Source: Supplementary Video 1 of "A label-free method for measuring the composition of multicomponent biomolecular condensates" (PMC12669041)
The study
The authors use quantitative phase imaging, a label-free holographic microscopy method, to measure the composition of micrometre-sized protein droplets (condensates) reconstituted in vitro from purified proteins.

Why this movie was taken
It follows one field of condensates of untagged full-length PGL-3, a C. elegans P granule protein, in buffer with 75 mM KCl at 25 °C. There are no cells and no fluorescent labels. Droplets of different sizes sit on a PEG-coated coverslip in a sealed flowcell, surrounded by dilute solution. It is a single panel and appears to be the phase image: colour gives the optical phase shift, which depends on both local droplet thickness and the refractive index difference from the surroundings (blue-purple low, through pink and orange, to yellow high). The printed clock (hh:mm, probably time since phase separation was induced) runs from 02:54 to 19:09 over 66 frames, about 15 min apart. Scale bar 10 µm.

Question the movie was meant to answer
Do the size and optical phase shift of individual condensates change or stay constant as they age, and does the behaviour depend on droplet size?

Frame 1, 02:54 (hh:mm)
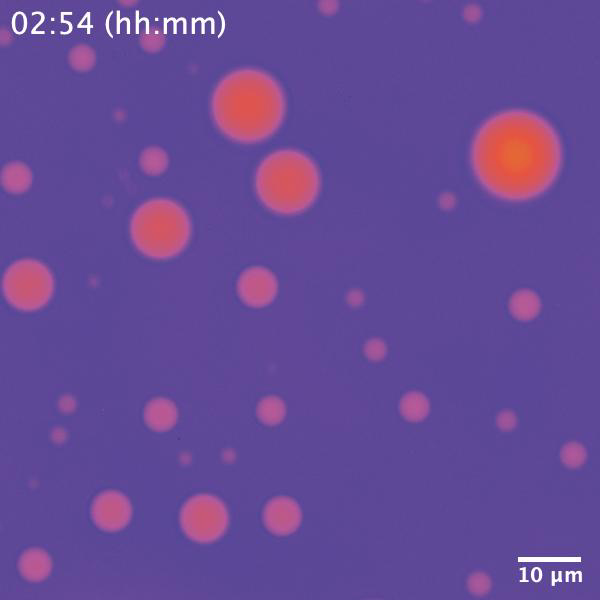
PGL-3, a scaffold protein of the P granules in *C. elegans* germ cells, has separated here without cells or partners into a protein-dense phase and a dilute solution. Weak attractions between PGL-3 molecules, probably largely electrostatic and so favoured by the low salt, hold the dense phase together while molecules can exchange across its surface. Interfacial tension rounds each condensate, and the circular outlines, from about 2 to 14 µm across, fit liquid that relaxed before or by this time, although one frame cannot show whether it still flows.

Contrast comes from the protein itself: phase shift rises with thickness and with the protein's excess refractive index. The larger condensates delay light more, most strongly at their centres, as expected if all share a similar PGL-3 concentration and differ mainly in height.

Nearly three hours in, the condensates are mostly well separated, with even the close large pair still distinct. From here they could fuse, trade protein through the dilute phase (Ostwald ripening), or age; in other work, PGL-3 droplets grow more viscous over time. If a condensate loses solvent and densifies, it should shrink while its refractive index rises, so following size and phase together tests whether composition drifts, and whether small and large droplets differ.

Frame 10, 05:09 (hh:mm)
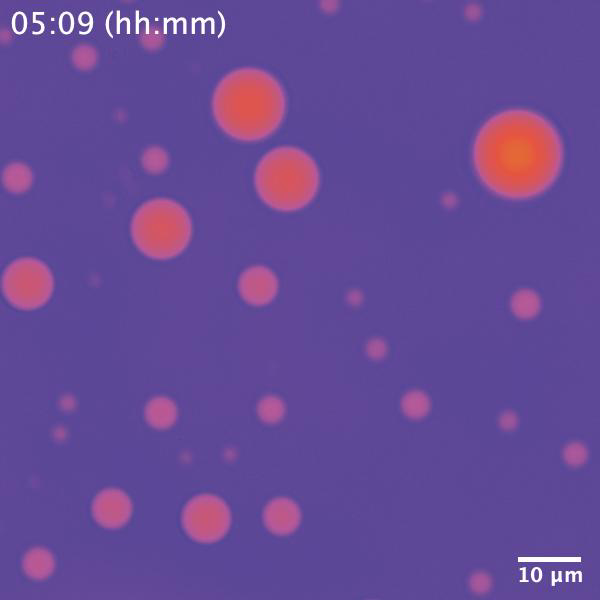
The smallest PGL-3 condensates are slowly losing protein while the large ones hold steady, so stability already depends on size. Over these two and a quarter hours, the faintest droplets, about 1 to 2 µm across, fade progressively and some are almost lost. Several only slightly larger ones shrink and weaken a little, while those above about 6 µm keep their diameter and central phase shift within what can be judged by eye. This fits Ostwald ripening: strongly curved surfaces hold PGL-3 less tightly, so it escapes into the dilute phase and can redeposit on larger droplets. The small droplets contain so little protein that the expected gain would be invisible. Slow net dissolution or loss to surfaces is not excluded; a focus drift could dim small droplets too, but less plausibly this steadily.

Because phase falls along with size, the small droplets look to be dissolving rather than densifying. The close large pair jiggles by a fraction of a micrometre without fusing, so the PEG surface does not pin them rigidly.

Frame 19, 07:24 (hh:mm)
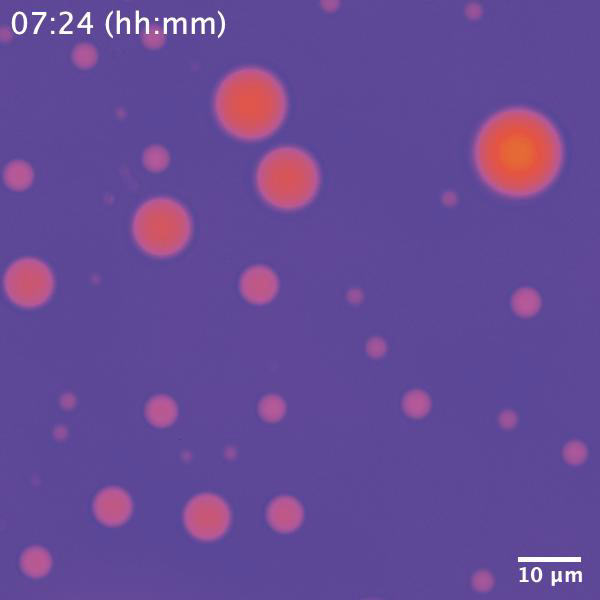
The small PGL-3 condensates go on losing protein while the large ones barely change, so the field has not reached a steady state. Over these two and a quarter hours, condensates about 3 to 4 µm across narrow by roughly another 4%. Their phase summed over the whole droplet, which tracks protein content and depends little on focus, falls by around 10%. The largest narrows by about 1% and keeps its sum within 2%. The faintest droplets look crisper again without regaining summed phase, so that is focus rather than recovery.

Proportionally greater loss from small droplets fits Ostwald ripening, but no large one visibly gains, so net loss to the dilute phase or to surfaces is equally possible. The curvature drive is probably weak: other work puts the interfacial tension of fresh PGL-3 droplets at 75 mM KCl near 5 µN/m (PMC12289542).

Refractive index may have risen by 2 to 3% across sizes, a first hint of densification near the measuring limit. Some condensates wander about half a micrometre, fitting weak adhesion to PEG. None fuse, probably because contact is rare, which says little about whether the interiors have hardened.

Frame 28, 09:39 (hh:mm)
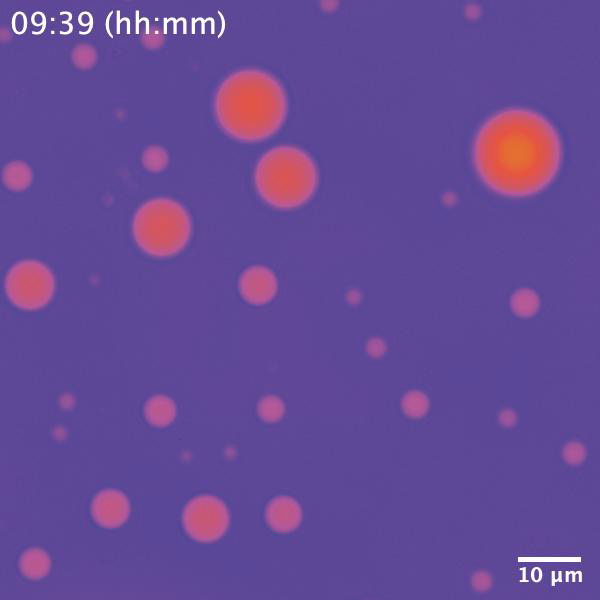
The PGL-3 condensates are slowly contracting and becoming denser at every measurable size. The large ones narrow by nearly 2% and those 3 to 6 µm across by 2 to 3%, while central phase holds or rises slightly. A droplet that thins without dimming must have a higher refractive index, here by about 4%. Index rises by a similar fraction in large and small condensates, so focus is an unlikely explanation and the change probably lies in the dense phase itself. Solvent is the main loss from the large ones, whose phase summed over the droplet falls by only 1 to 2%.

Small condensates still lose protein as well, about 5% in this interval. The faintest droplet vanishes between 09:09 and 09:24, after fading since the start. It may have dissolved completely, although so sudden an end also fits detachment or loss below the detection limit. No large condensate grows, so transfer between droplets by Ostwald ripening is not shown.

The close large pair ends about half a micrometre nearer, by back-and-forth wandering rather than steady approach. A visible gap remains, so their ability to coalesce is untested.

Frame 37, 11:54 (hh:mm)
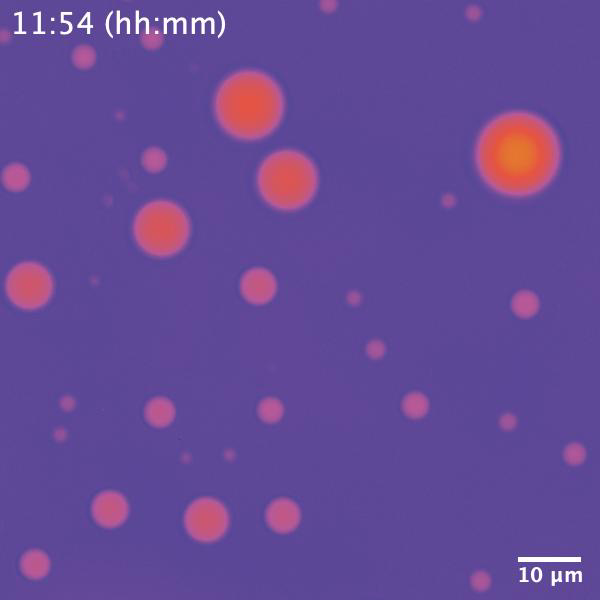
The PGL-3 condensates are now clearly densifying, losing solvent while keeping most of their protein. All measurable sizes narrow by about 3 to 4% in this interval, roughly twice the previous change, and the central phase of the large ones rises. Shrinkage at constant composition would lower the phase as the droplet thins, so refractive index, and hence protein concentration, has risen by about 7 to 8%, and by a similar fraction from about 14 µm down to 4 µm. Molecules inside may be forming more or longer-lived contacts that squeeze out solvent; simulations link solvent expulsion to condensates becoming more viscous and elastic with age (PMC11759064).

Ostwald ripening cannot produce this, since it should enlarge the biggest condensates and leave composition unchanged. A second, smaller process continues beside it: phase summed over each droplet falls by roughly 3% in the large condensates and 4 to 5% in the small ones, so some protein is probably still leaving. The remaining faint droplets persist. The close large pair wanders about 0.6 µm apart, so fusion remains untested.

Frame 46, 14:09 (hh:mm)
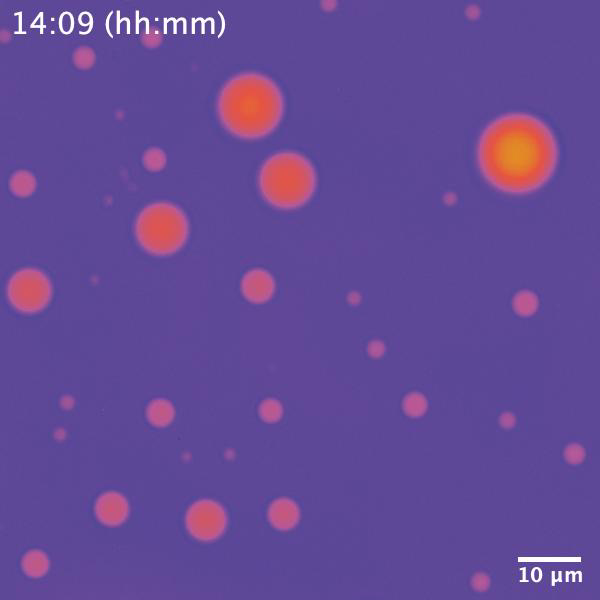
The PGL-3 condensates are contracting and densifying about twice as fast as before. Large, mid-sized and small ones all narrow by about 7% in this interval, so if they shrink equally in all directions they lose about a fifth of their volume. Their refractive index rises by roughly 13 to 18%, which accounts for most of that loss as solvent. Phase summed over the droplet still falls by around 6%, so a little protein may be leaving too. The central rise is most visible in the two biggest.

The same fractional change at every size points to something happening throughout the dense phase, perhaps PGL-3 molecules forming more or tighter contacts, or to a change in the shared buffer. Ostwald ripening or dissolution would shrink small droplets proportionally faster and would not raise their index. Beading up on the surface is also unlikely, because the phase still falls from centre to edge as in a sphere, as it did earlier, so each condensate becomes smaller rather than narrower and taller.

One small condensate moves about 1.7 µm within half an hour and then stays put, so adhesion remains weak. No droplets fuse.

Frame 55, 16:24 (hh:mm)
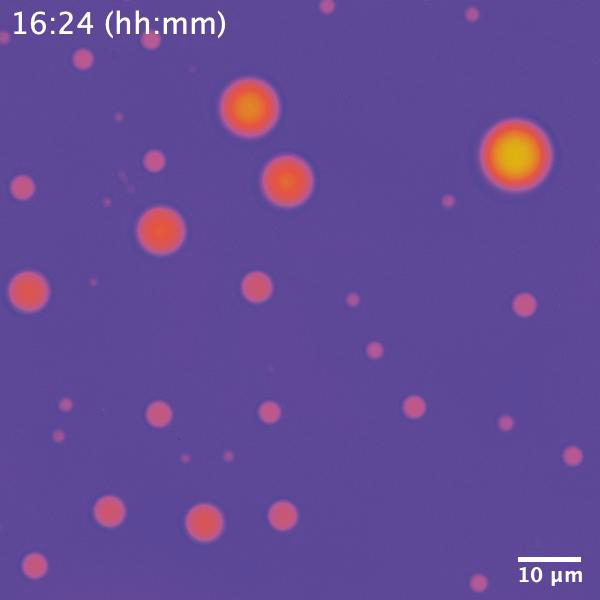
The PGL-3 condensates are contracting faster still, and even the small ones now visibly densify. From the largest down to about 3 µm, all narrow by about 8 to 10%, a loss of roughly a quarter of their volume if they shrink evenly. Refractive index climbs by about 25 to 30% at every size. A shorter light path should lower the signal, so rising central phase means that solvent leaves while most of the protein stays and becomes more concentrated.

The similar fractional shrinkage argues against a process limited by transport to the surface, which would act faster on small droplets. Water could leave a 10 µm droplet in seconds, so hours of change point to slow molecular rearrangement, probably PGL-3 building more lasting contacts, or to a gradual buffer change. The faintest condensates strengthen too. Those that were losing protein through the early hours now keep most of their remaining summed phase, so the early dissolution appears to have nearly stopped. A denser, more tightly connected phase might release protein less easily, though that link is a guess.

The close pair keeps its spacing while its gap widens by shrinkage, so fusion stays untested.

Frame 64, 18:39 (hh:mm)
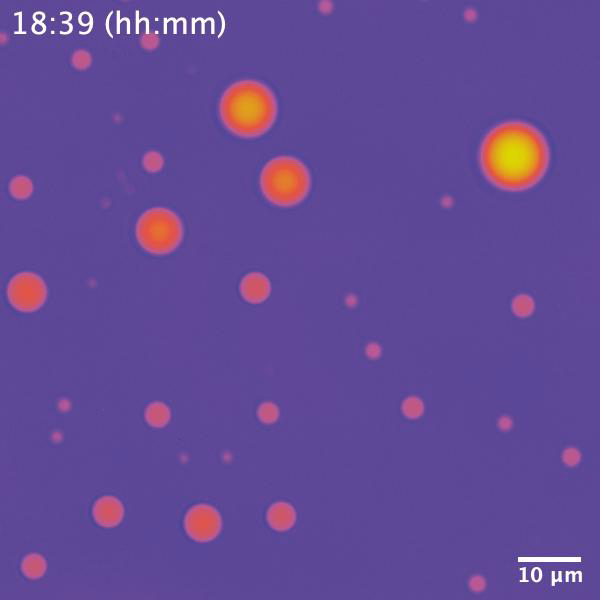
The PGL-3 condensates are still densifying, but contraction is slowing towards a plateau. The largest narrow by about 4 to 5%, less than half the previous change, and most of that comes early in the interval. Condensates first about 5 to 8 µm across narrow by only about 2 to 3%. Central phase keeps climbing at all these sizes, and refractive index rises by roughly 10 to 20%. Phase summed over each droplet has stopped falling, so net protein loss appears to have ended while the last solvent leaves.

Slightly less narrowing in the smaller condensates could mean that they finish sooner, but the difference is close to what edge blur can produce. A levelling off shared by all sizes fits a dense phase approaching a more tightly connected state; it could equally reflect a buffer change running its course.

The faintest droplets blur and weaken at their centres late on, yet their summed phase holds, so this is slight defocus rather than renewed protein loss. Outlines stay round and nothing fuses, so the movie cannot tell whether the interiors have hardened.

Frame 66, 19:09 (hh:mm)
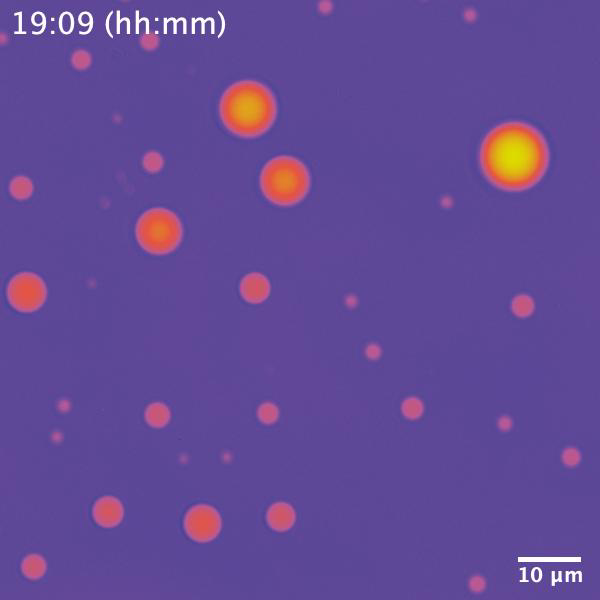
The PGL-3 condensates have practically stopped contracting. Over this last half hour the largest narrow by only about 0.3%, against about 1% expected at the previous interval's average rate, and central phase shifts are equal or marginally higher. The faintest droplets look slightly soft but keep their summed phase, so focus explains it.

Over the whole movie, diameters fell by about a quarter from 14 µm condensates down to about 4.5 µm ones, and by about 30% in smaller ones. If they shrank evenly, volume fell to about 40%, while refractive index contrast, and so PGL-3 concentration, roughly doubled at every size. Together these mean that mainly solvent left, with roughly 80 to 90% of the protein kept in the larger condensates and about 70% in the small ones, whose losses came mostly in the early hours.

The slow start, acceleration and plateau fit gradual rearrangement of protein contacts, or a drift in buffer such as pH. Evaporation through an imperfect seal fits less well, because it would raise salt, which makes PGL-3 condensates less viscous and lowers their interfacial tension in other work (PMC12289542).

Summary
PGL-3 alone formed a protein-dense phase in contact with dilute solution, held together by weak intermolecular attractions and rounded by interfacial tension. Phase shift reports thickness multiplied by excess refractive index, so size and phase together reveal protein concentration, and phase summed over a droplet reveals protein content. Two processes overlap. From the start, small condensates lost protein, and the faintest vanished between 09:09 and 09:24, while the largest kept nearly all of theirs for the first hours. Meanwhile all condensates contracted and densified: by about 5% in refractive index contrast by 07:24, 16% by 11:54, 35% by 14:09 and 75% by 16:24, fastest between about 13:00 and 17:00, then levelling off by 19:09. The largest went from about 14.5 to 10.8 µm across while its central phase climbed. Volume fell to about 40% if shrinkage was even, and PGL-3 concentration about doubled, so mostly solvent left. Probable causes are slow strengthening of PGL-3 contacts or a gradual buffer change. No condensates fused, and they stayed round, which does not show whether they remained liquid.

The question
Size and phase shift do not stay constant: compare 02:54 with 11:54, 16:24 and 19:09. Diameters fall by about 25% from the largest condensates down to ones about 4.5 µm across, and by about 30% in those 2.5 to 4 µm across. Central phase rises visibly from the largest down to 2 to 3 µm. Densification depends little on size: index contrast follows nearly the same time course in large, mid-sized and small condensates and ends near twofold in all. Protein loss does depend on size: by 11:54 summed phase had fallen by about 5% in the largest, 15% near 5 µm and 30% near 3 µm. That is why small ones narrowed more early on, although they did not densify sooner. Absolute values depend on a phase scale reconstructed from the picture's colours, so they need checking against the original phase data.

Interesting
First, densification is nearly synchronous across sizes from 14 to 3 µm. A process starting at the surface and spreading inwards should finish first in small droplets, so rearrangement throughout the interior or a shared buffer change fits better. Confidence is fairly high for the synchrony, low for the cause; replace the buffer after contraction to test reversibility, and monitor salt and pH.

Second, small condensates lose protein early, then the loss stops as the dense phase concentrates, and no large one grows. Ostwald ripening alone would feed the large ones, so protein may go into the dilute phase or onto surfaces; later, stronger contacts may hold it in. Confidence is moderate for the loss, low for where it goes; measure dilute-phase concentration over time and exchange of trace-labelled protein by photobleaching.

Third, change is slow at first, then accelerates and stops. Cooperative contact formation could do this, as could drifting pH. In other work PGL-3 droplets at 75 mM KCl become thousands of times more viscous by 45 h (PMC12289542), so concentration may rise alongside hardening. Confidence is high for the time course, low for mechanism; measure stiffness with optical tweezers on the same droplets, including forced fusion of young and old ones.

